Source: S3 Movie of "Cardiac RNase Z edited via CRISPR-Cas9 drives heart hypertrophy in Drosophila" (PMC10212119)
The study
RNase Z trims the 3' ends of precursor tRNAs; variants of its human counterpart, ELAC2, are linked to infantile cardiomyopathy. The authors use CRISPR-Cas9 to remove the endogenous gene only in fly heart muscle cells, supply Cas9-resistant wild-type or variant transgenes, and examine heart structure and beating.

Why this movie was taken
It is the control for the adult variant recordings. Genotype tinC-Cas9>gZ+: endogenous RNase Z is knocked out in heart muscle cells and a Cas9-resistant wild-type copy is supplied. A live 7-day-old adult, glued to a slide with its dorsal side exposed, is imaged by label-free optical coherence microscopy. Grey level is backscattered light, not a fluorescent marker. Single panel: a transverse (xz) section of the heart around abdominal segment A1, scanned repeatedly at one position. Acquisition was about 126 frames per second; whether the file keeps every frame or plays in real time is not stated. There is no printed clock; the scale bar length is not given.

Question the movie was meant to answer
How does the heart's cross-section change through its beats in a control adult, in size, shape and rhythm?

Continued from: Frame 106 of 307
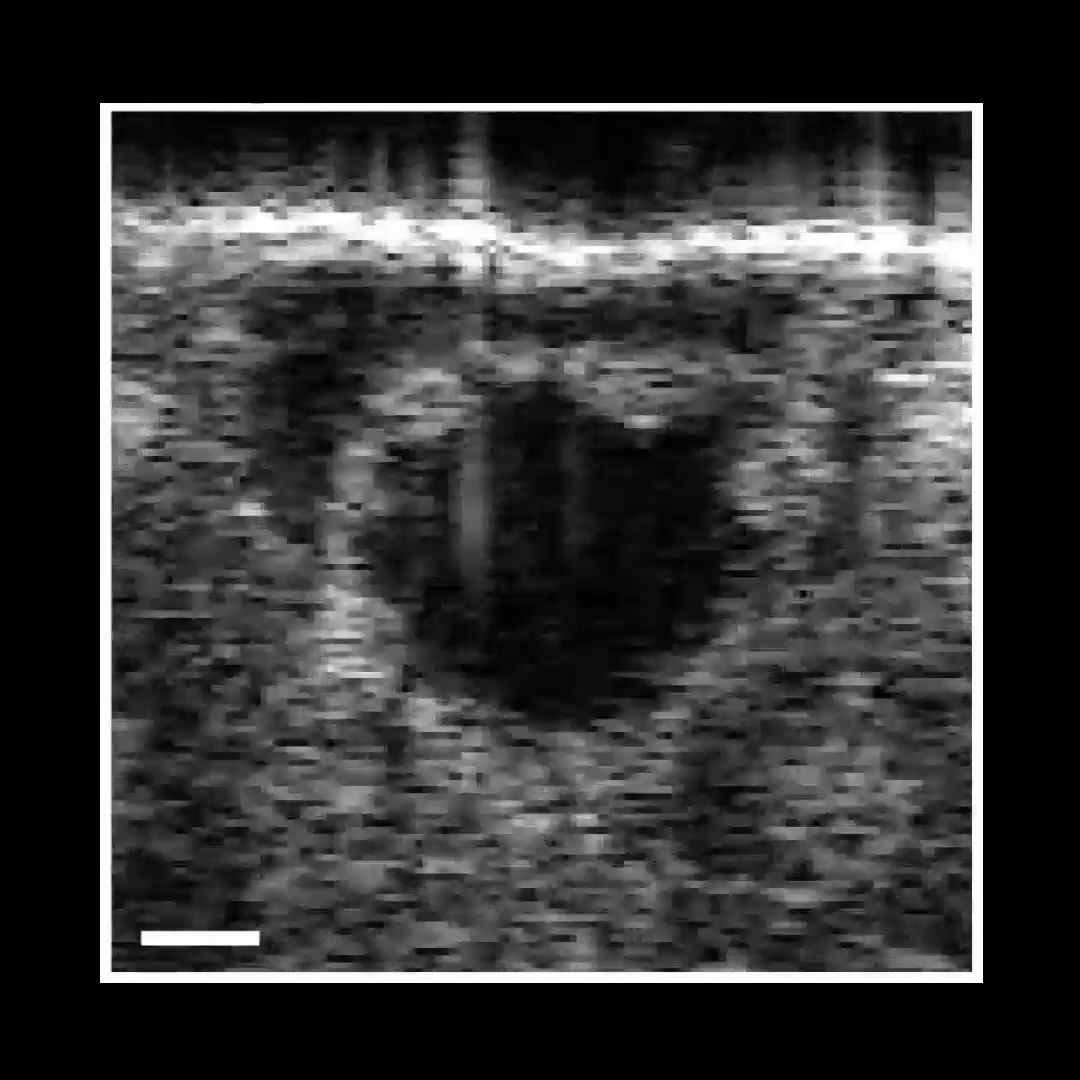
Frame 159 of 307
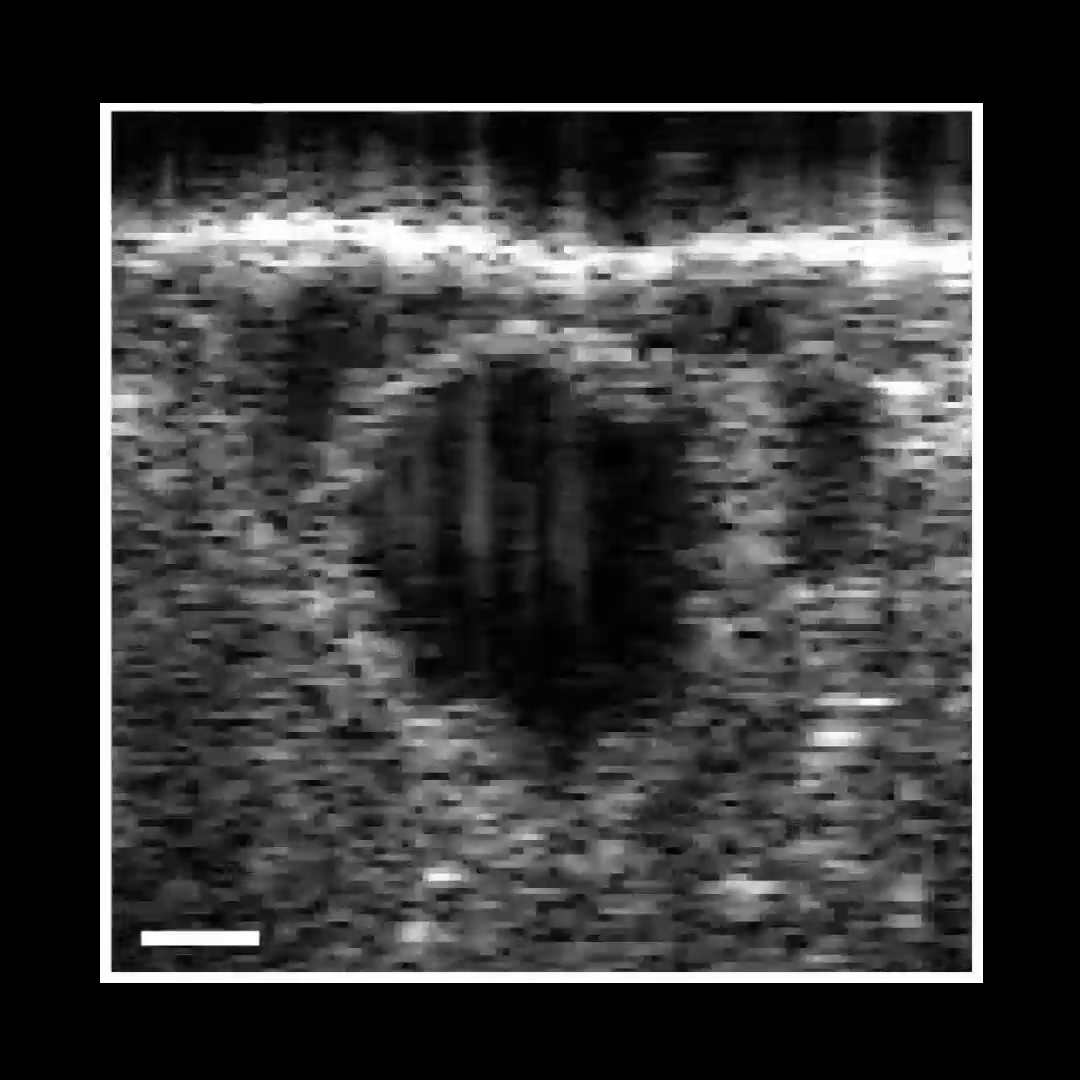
The cardiomyocytes are partway through another contraction of a slow, seven-frame beat that was interrupted once. About midway through this interval, near frames 120 to 125, one contraction came early: its cycle lasted only about five frames, and the chamber began to empty before reaching its usual size, at about four-fifths of its normal area. The next beat took about eight frames and filled beyond normal. Together the two took about thirteen frames instead of fourteen, so the pause only partly made up for the early beat. A premature beat that reset the pacemaker would do this, with the short filling time limiting one stroke and the long one enlarging the next; uneven omission of frames could distort the intervals but hardly the filling. The heart then returned to seven frames, with its lumen swinging between about four and two scale bars and losing roughly 70% or more of its area.

The chamber now reads as emptying, whereas the similarly sized chamber in the previous note was filling. It is narrower and deeper, with a higher roof and a ventral taper, supporting the idea that the wall does not retrace its path. Early in this squeeze the side walls move in while the roof rises and depth even grows; the floor lifts later. Circular myofibrils probably draw the sides in first while trapped hemolymph lifts the roof or ventral attachments hold the floor down. Movement of the heart lengthwise through the section could also contribute.

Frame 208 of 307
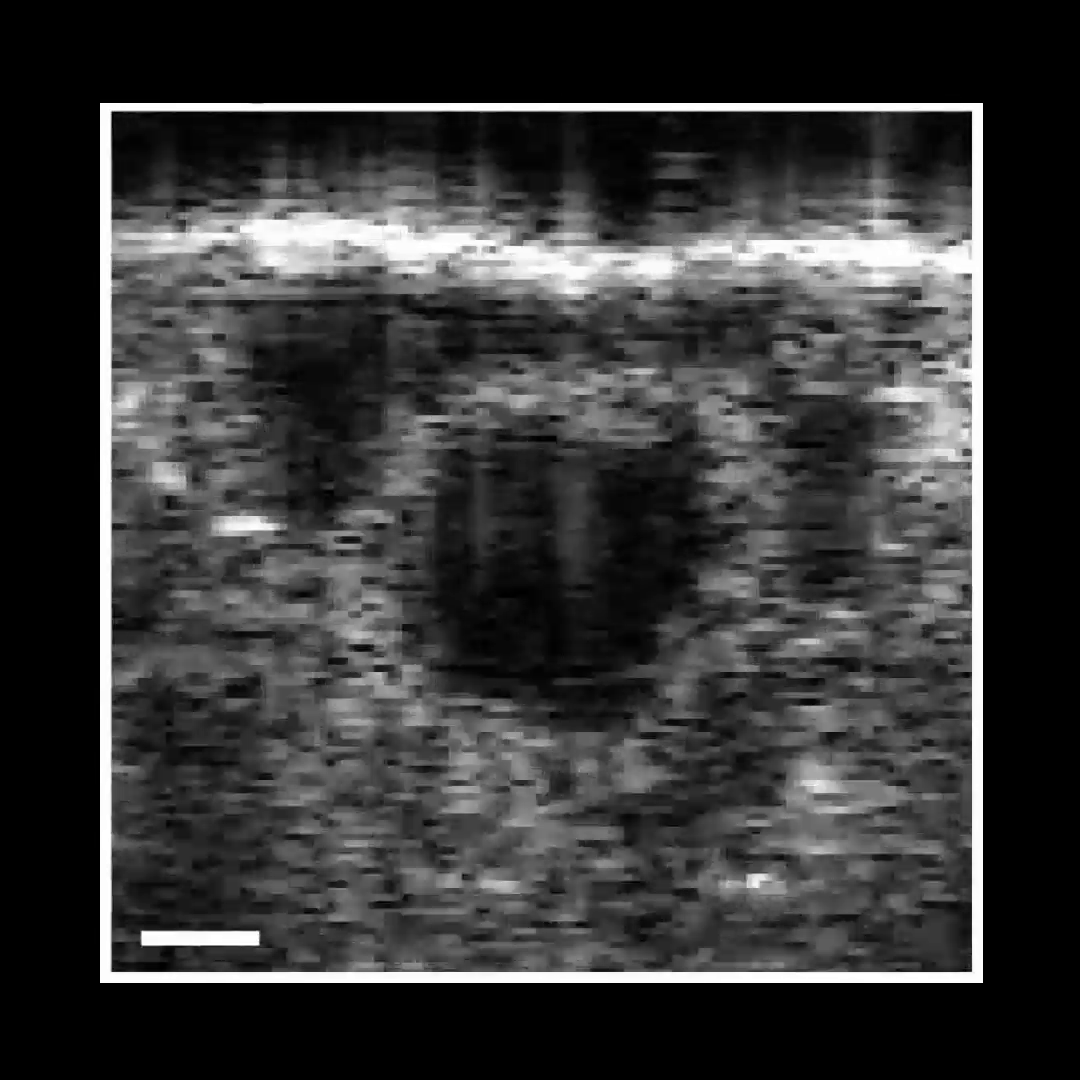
The heart muscle has just passed end-systole and is beginning to relax, and during this interval its beat has quickened. Cycles held at seven frames until about frame 190, then shortened unevenly to between five and a half and seven. The time is lost from the open phase, so the shortest cycle filled the chamber only to about 87% of the usual area, while the longer ones still reached about four scale bars wide. The contracted lumen stays near two scale bars, so squeeze strength looks unchanged and the muscle is simply given less time to refill. A change of pacemaker or of wave direction could do this, though neither can be seen in one section.

The first opening is uneven. The ventral half of the lumen broadens and loses its systolic taper, while the roof remains thick and low and the low-scattering space between it and the cuticle stays open. A bright spot in the tissue beside the heart also keeps its systolic position, so surrounding tissue has not yet recoiled. This supports the earlier idea that some wall regions relax first: probably ventrolateral cardiomyocytes lose tension, or yield to hemolymph, before recoil and alary muscles lift the roof. Lengthwise motion of the heart through the section could mimic some of this.

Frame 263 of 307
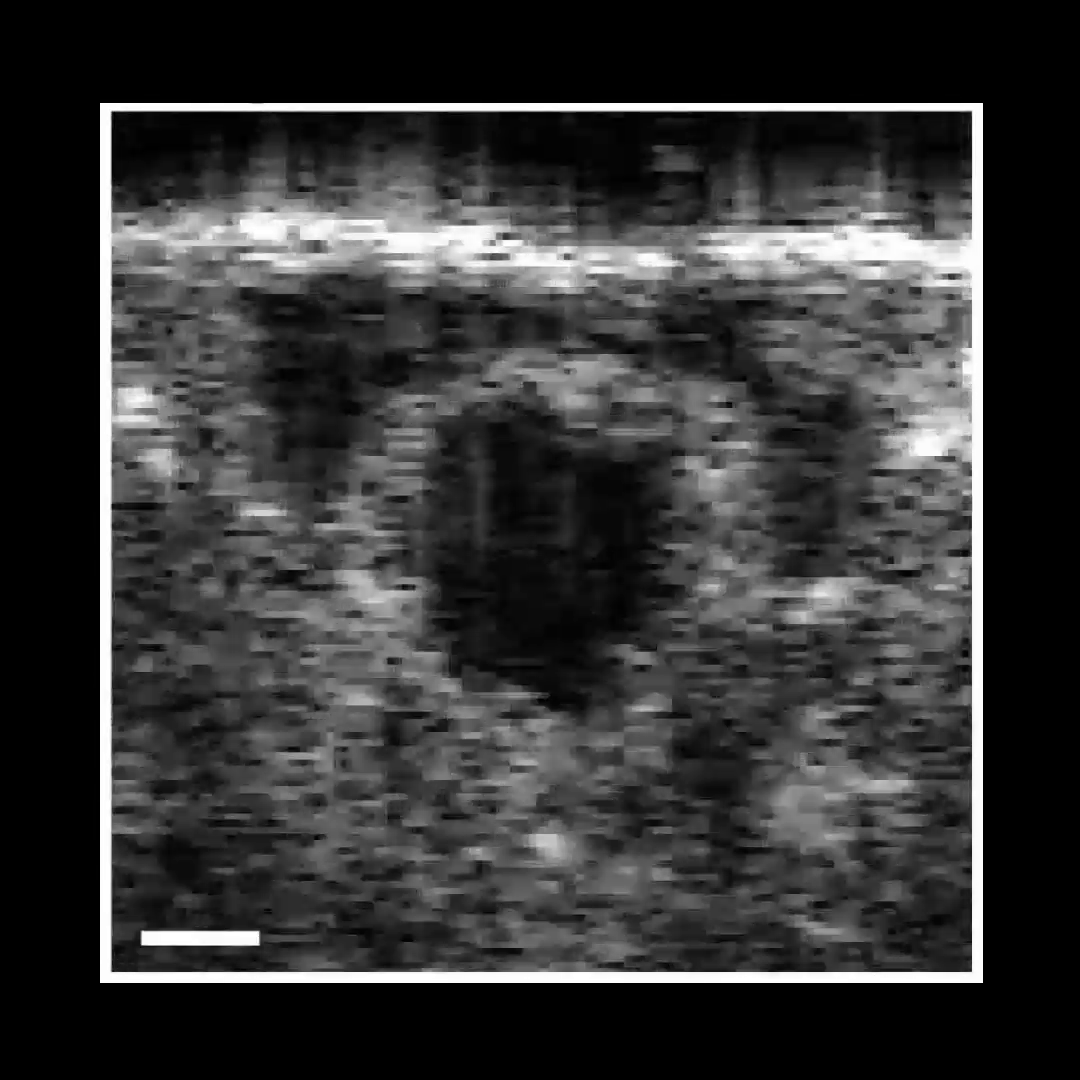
The cardiomyocytes are finishing another squeeze, and the heart now beats faster and fills less. Cycles take five to just over six frames, and the lumen reaches between about three and a quarter and nearly four scale bars wide, on average some 15% less area than during the slow beating. It still contracts to about two, so each stroke removes less, roughly 60 to 70% of the area. The contracted size is nearly unchanged and the open phase is much shorter, so the smaller stroke probably reflects less filling time, not weaker muscle or constriction. Sparse frames make some peaks easy to miss, but even the fullest chambers stay below those of the seven-frame beats.

In the latest beat the muscle expands the chamber quickly. Then one lateral wall starts inward while the roof rises and depth still grows, before both sides and the roof close in two quick steps. The start of this squeeze therefore repeats the order seen earlier: side wall first, whole ring after.

The roof bulge also persists off-centre into systole, more prominent as the wall thickens. It is probably a fixed structure, perhaps the dorsal seam between paired cardiomyocytes or a nucleus-bearing swelling, pushed inward as the surrounding muscle shortens.

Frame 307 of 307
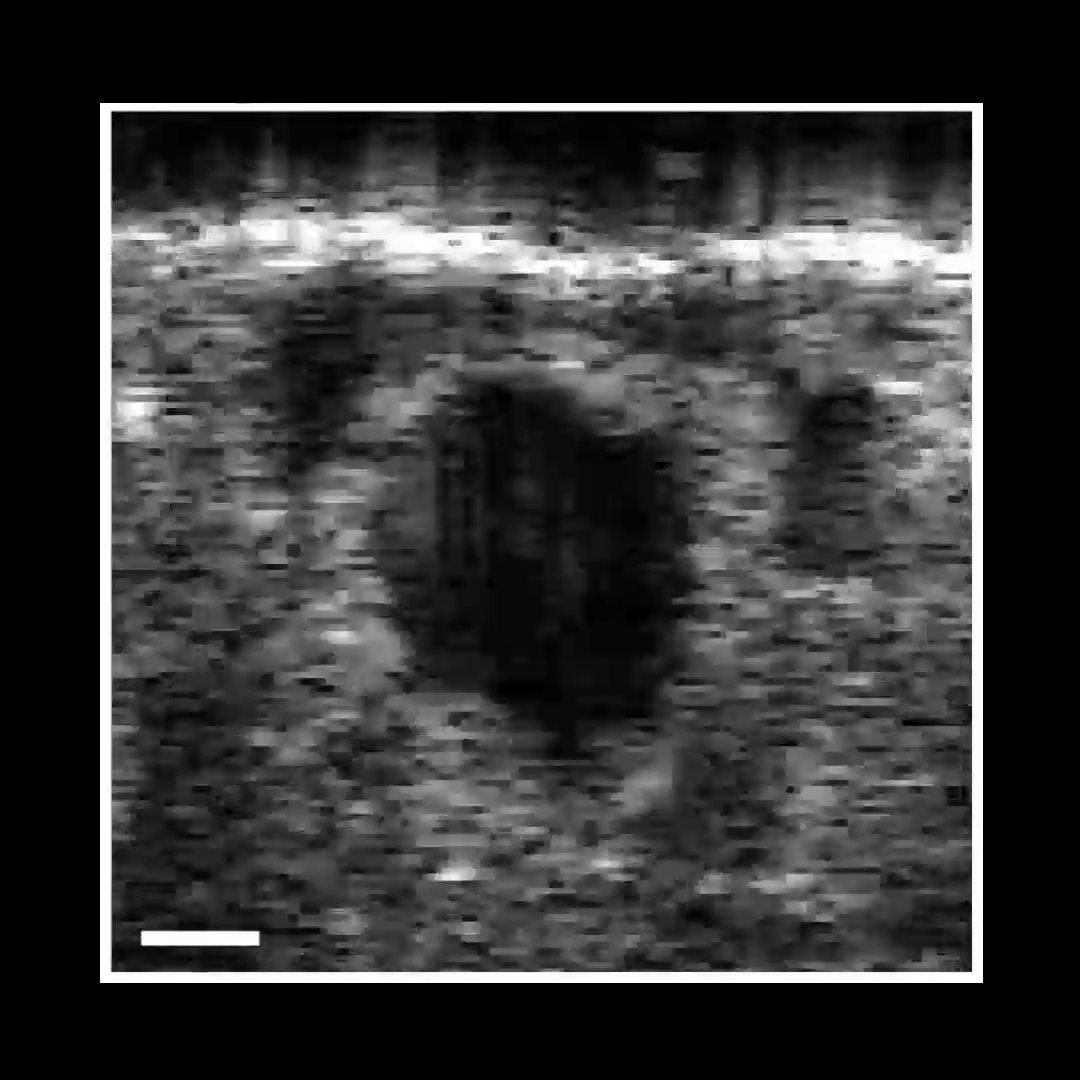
The cardiomyocytes are emptying the chamber again, and the heart has returned from fast to slower, deeper beating. Until about frame 281 its cycles took under six frames and filled the lumen only to about three and a half scale bars. Then one beat of seven to seven and a half frames kept the muscle relaxed about twice as long, and the chamber filled back to four scale bars wide. The next beats took about six and seven and a half frames and filled almost as fully, so the earlier reduced filling was reversible. The contracted lumen stayed near two scale bars throughout, and the larger strokes again lose over 70% of the area.

In the last cycle the lumen reopens from about two to nearly four scale bars in three steps, the last the smallest, then loses half its area, mostly in one step. This contraction starts unevenly: one lateral wall moves in and a low-scattering space begins to open beside it while the roof still rises, before both sides, roof and floor close together. The same start was seen in the first full beat and in several since. Trapped hemolymph pushed upward by the first-shortening cardiomyocytes could lift the roof, though lengthwise motion remains possible.

The heart shows no arrest and no lasting dilation or constriction, which fits rescue by wild-type RNase Z, but its rhythm is not uniform, and the true heart rate and tRNA processing cannot be read here.

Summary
Cardiomyocytes pump hemolymph by shortening mainly circular myofibrils, then relaxing while recoil and alary muscles probably reopen the tube. The chamber starts in late systole (frame 1), fills to nearly four scale bars wide by frame 5, and is well into its next squeeze by frame 7. Every later beat contracts it to about two scale bars, and it never closes.

Contracted size is steady, but rhythm and filling are not. Beats take just under six frames until about frame 55, about seven until near frame 190, then quicken to about five and a half until near 281, and slow again. Longer beats open the chamber wider: it fills to about four scale bars at seven frames, and to roughly 15 to 20% less area in the fast stretches. The switch near frame 55 includes an eight-frame beat with the fullest chamber of the movie (frame 59). One early beat near frames 120–125 fills poorly and is followed by a longer, fuller one. The muscle's sustained work fits rescue by wild-type RNase Z, whose tRNA processing is not visible.

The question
Partly answered. Size change is clear in relative terms: from about three and a quarter to just over four scale bars wide when full, depending on the beat's length, to about two, with 60 to 77% of the area lost and no lasting dilation or constriction. Shape is also clear: the chamber is broad and rounded when full (frame 5), small and ventrally tapered near end-systole (frame 1). Rhythm is answered only in frames: about 48 beats, without arrest but with slow and fast stretches and one premature beat. At 126 frames per second these beats would exceed 15 per second, so frames were probably omitted, and true rate and phase durations cannot be read. One fly also cannot define normal variation.

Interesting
1. The heart switches between slow and fast beating, and filling follows: longer beats fill more, while the contracted size and the duration of the squeeze hardly change. Because the extra time lies almost wholly in the open phase, a simple change in frame sampling does not explain it. This is fairly secure, although sparse frames exaggerate the loss of filling in short beats. Intact adult flies periodically reverse heartbeat direction (PMC5362267), so reversal is possible but a guess. Test: timestamped imaging at two segments, or calcium imaging, to find wave direction.

2. The wall does not retrace its path. At equal area, opening chambers are broader and shallower with a lower roof, and emptying chambers narrower and deeper with the roof nearer the cuticle, in slow and fast stretches alike (opening at 55, 106; emptying at 159, 307). Each squeeze typically starts with one lateral wall while the roof rises. The difference is fairly sure; regional relaxation or restraint as its cause is not, because lengthwise motion could contribute. Test: phase-matched volumetric imaging, then alary-muscle ablation.

3. The early beat near frames 120–125 and its incomplete pause suggest a premature beat that reset the pacemaker. Confidence is moderate: it happens once, and uneven frame omission could alter its timing, though hardly its filling. Test: a longer timestamped recording, to learn how often controls do this.

4. A roof bulge recurs off-centre (frames 5, 55), perhaps a dorsal seam or nucleus-bearing swelling. Recurrence is fairly sure; identity is not. Test: nuclear and membrane markers in the same section.

